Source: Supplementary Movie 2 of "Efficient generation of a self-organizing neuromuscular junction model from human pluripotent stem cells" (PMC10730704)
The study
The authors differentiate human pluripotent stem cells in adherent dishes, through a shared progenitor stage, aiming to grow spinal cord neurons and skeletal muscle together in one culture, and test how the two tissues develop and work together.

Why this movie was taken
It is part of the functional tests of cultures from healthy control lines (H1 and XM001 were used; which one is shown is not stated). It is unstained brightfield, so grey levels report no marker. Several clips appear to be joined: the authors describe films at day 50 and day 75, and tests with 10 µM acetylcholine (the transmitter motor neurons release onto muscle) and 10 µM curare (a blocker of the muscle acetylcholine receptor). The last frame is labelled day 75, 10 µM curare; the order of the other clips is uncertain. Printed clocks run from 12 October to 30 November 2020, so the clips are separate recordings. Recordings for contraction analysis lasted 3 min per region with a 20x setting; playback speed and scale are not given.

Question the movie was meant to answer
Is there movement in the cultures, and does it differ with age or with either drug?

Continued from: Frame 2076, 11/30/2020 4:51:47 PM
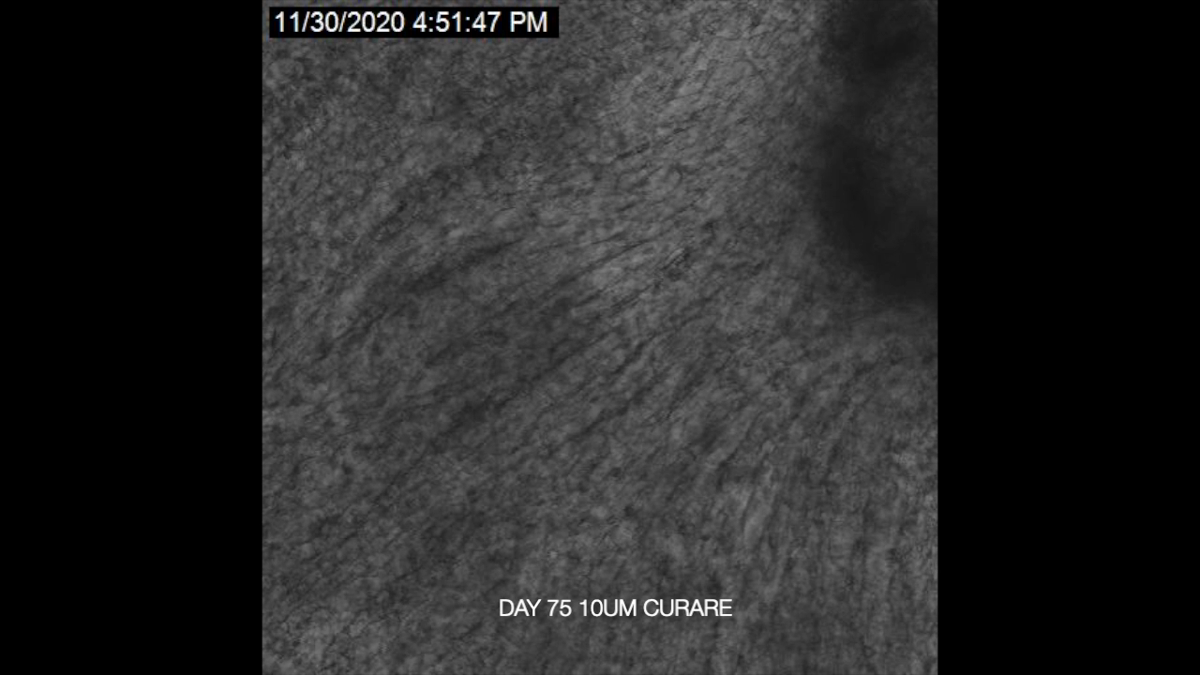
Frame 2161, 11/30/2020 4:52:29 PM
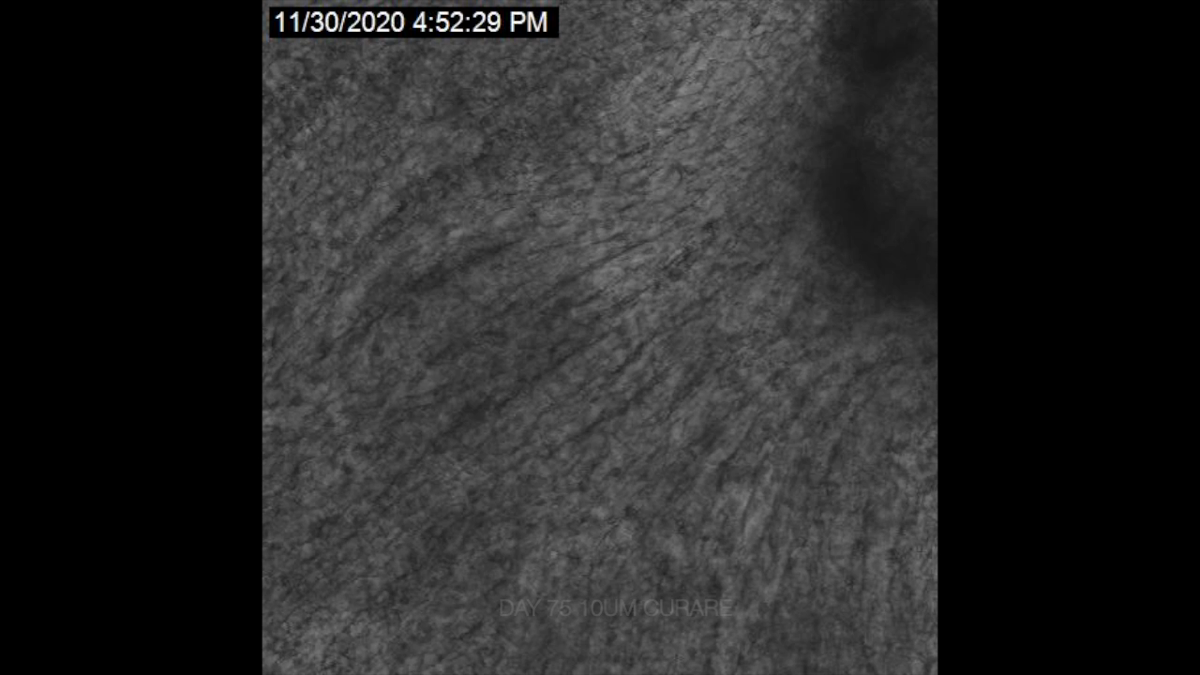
The day-75 tissue stays at rest to the end of its curare recording. Over these 42 seconds the aligned strands, the elongated cells below the dense mass and the edge of the mass hold their positions, completing three minutes without one visible contraction.

The same region made about nineteen small pulls in three minutes untreated and about a dozen strong ones in acetylcholine, so its silence now is well explained by activity that needed open nicotinic receptors, on muscle or on neurons. The preserved layer makes detachment an unlikely cause. Curare came last, however, so fatigue or lingering desensitization could contribute, and no washout shows recovery.

The day-50 region followed the same order on a smaller scale: two contractions untreated, at least six in acetylcholine and none clear in curare. Receptor-dependent contraction therefore seems to be present by day 50, with the day-75 tissue contracting more often and responding to acetylcholine with much larger, coordinated pulls. That suggests, without proving, that neuromuscular function matures with age, since dish and region also differ.

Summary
In a motor unit, a neuron releases acetylcholine, nicotinic receptors depolarize the muscle fibre, calcium leaves the sarcoplasmic reticulum, and actin and myosin shorten the fibre. This culture grows both partners together, though without staining neither can be identified here.

On 12 October (day 50), a region with two dense, bridged masses contracted weakly: twice untreated (6:29:02 and 6:30:54), at least six times in acetylcholine between 7:45:08 and 7:47:34, and not clearly in curare (8:19:34–8:22:32). Each pull was local and mostly gone within two to four seconds. On 30 November (day 75), a different tissue of aligned strands beside a dense mass made about nineteen small pulls in three untreated minutes (3:11:10–3:14:08), from varying sites. In acetylcholine it contracted about a dozen times, with the same pattern of convergence each time; the largest, at 4:22:58, was about four times the biggest untreated shift. In curare, from 4:49:30 to 4:52:29, the same tissue stayed still. No lasting contracture or detachment appeared.

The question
Yes, there is movement, and it differs with age and with both drugs. The movements stretch one part of the tissue, compress another and reverse, so they are contractions rather than shifts of dish or focus. Untreated, the day-75 tissue moves far more often than the day-50 one, but the clocks rule out one dish followed from day 50 to 75, and batch or region could explain the difference. At day 75, acetylcholine goes with larger, more synchronized contractions rather than more of them, and curare with none, as receptor-dependent contraction predicts. At day 50 acetylcholine goes with more frequent small twitches, but the counts are low. Twitches shorter than about two seconds could be missed, there is one region per age, curare came last and no washout is shown, so neither drug effect is proven.

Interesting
1. In acetylcholine the day-75 pulls became larger and shared one direction, whereas untreated pulls came from several sites. The transmitter may synchronize fibres by exciting motor neurons, or bring many fibres to threshold together. I am confident of the size difference and unsure of the cause. Calcium imaging of neurons and muscle together, with nerve action potentials blocked by a neuron-selective silencer, would separate them.

2. At 4:24:46 the strands farthest from the mass moved first, the two sides of the layer converged on a ridge, and the tissue beside the mass was stretched, dragging the mass edge about a quarter to a third as far. The shortening fibres probably lie in the far part of the layer, with the mass as a compliant attachment. I am fairly confident of the pattern, less so of where the fibres are. Traction-force mapping, laser cuts between mass and strands, and staining for sarcomeres and neurites would test it.

3. Contractions in acetylcholine were intermittent, lasting from about two to ten seconds with near-complete relaxation between, and those after 4:25 were weaker. Receptor desensitization, transmitter breakdown, fatigue or neuronal bursting could explain this. Confidence in any one cause is low, because the addition itself was not filmed. Filming through addition and washout, inhibiting acetylcholinesterase, and stimulating muscle directly at the end would distinguish them.

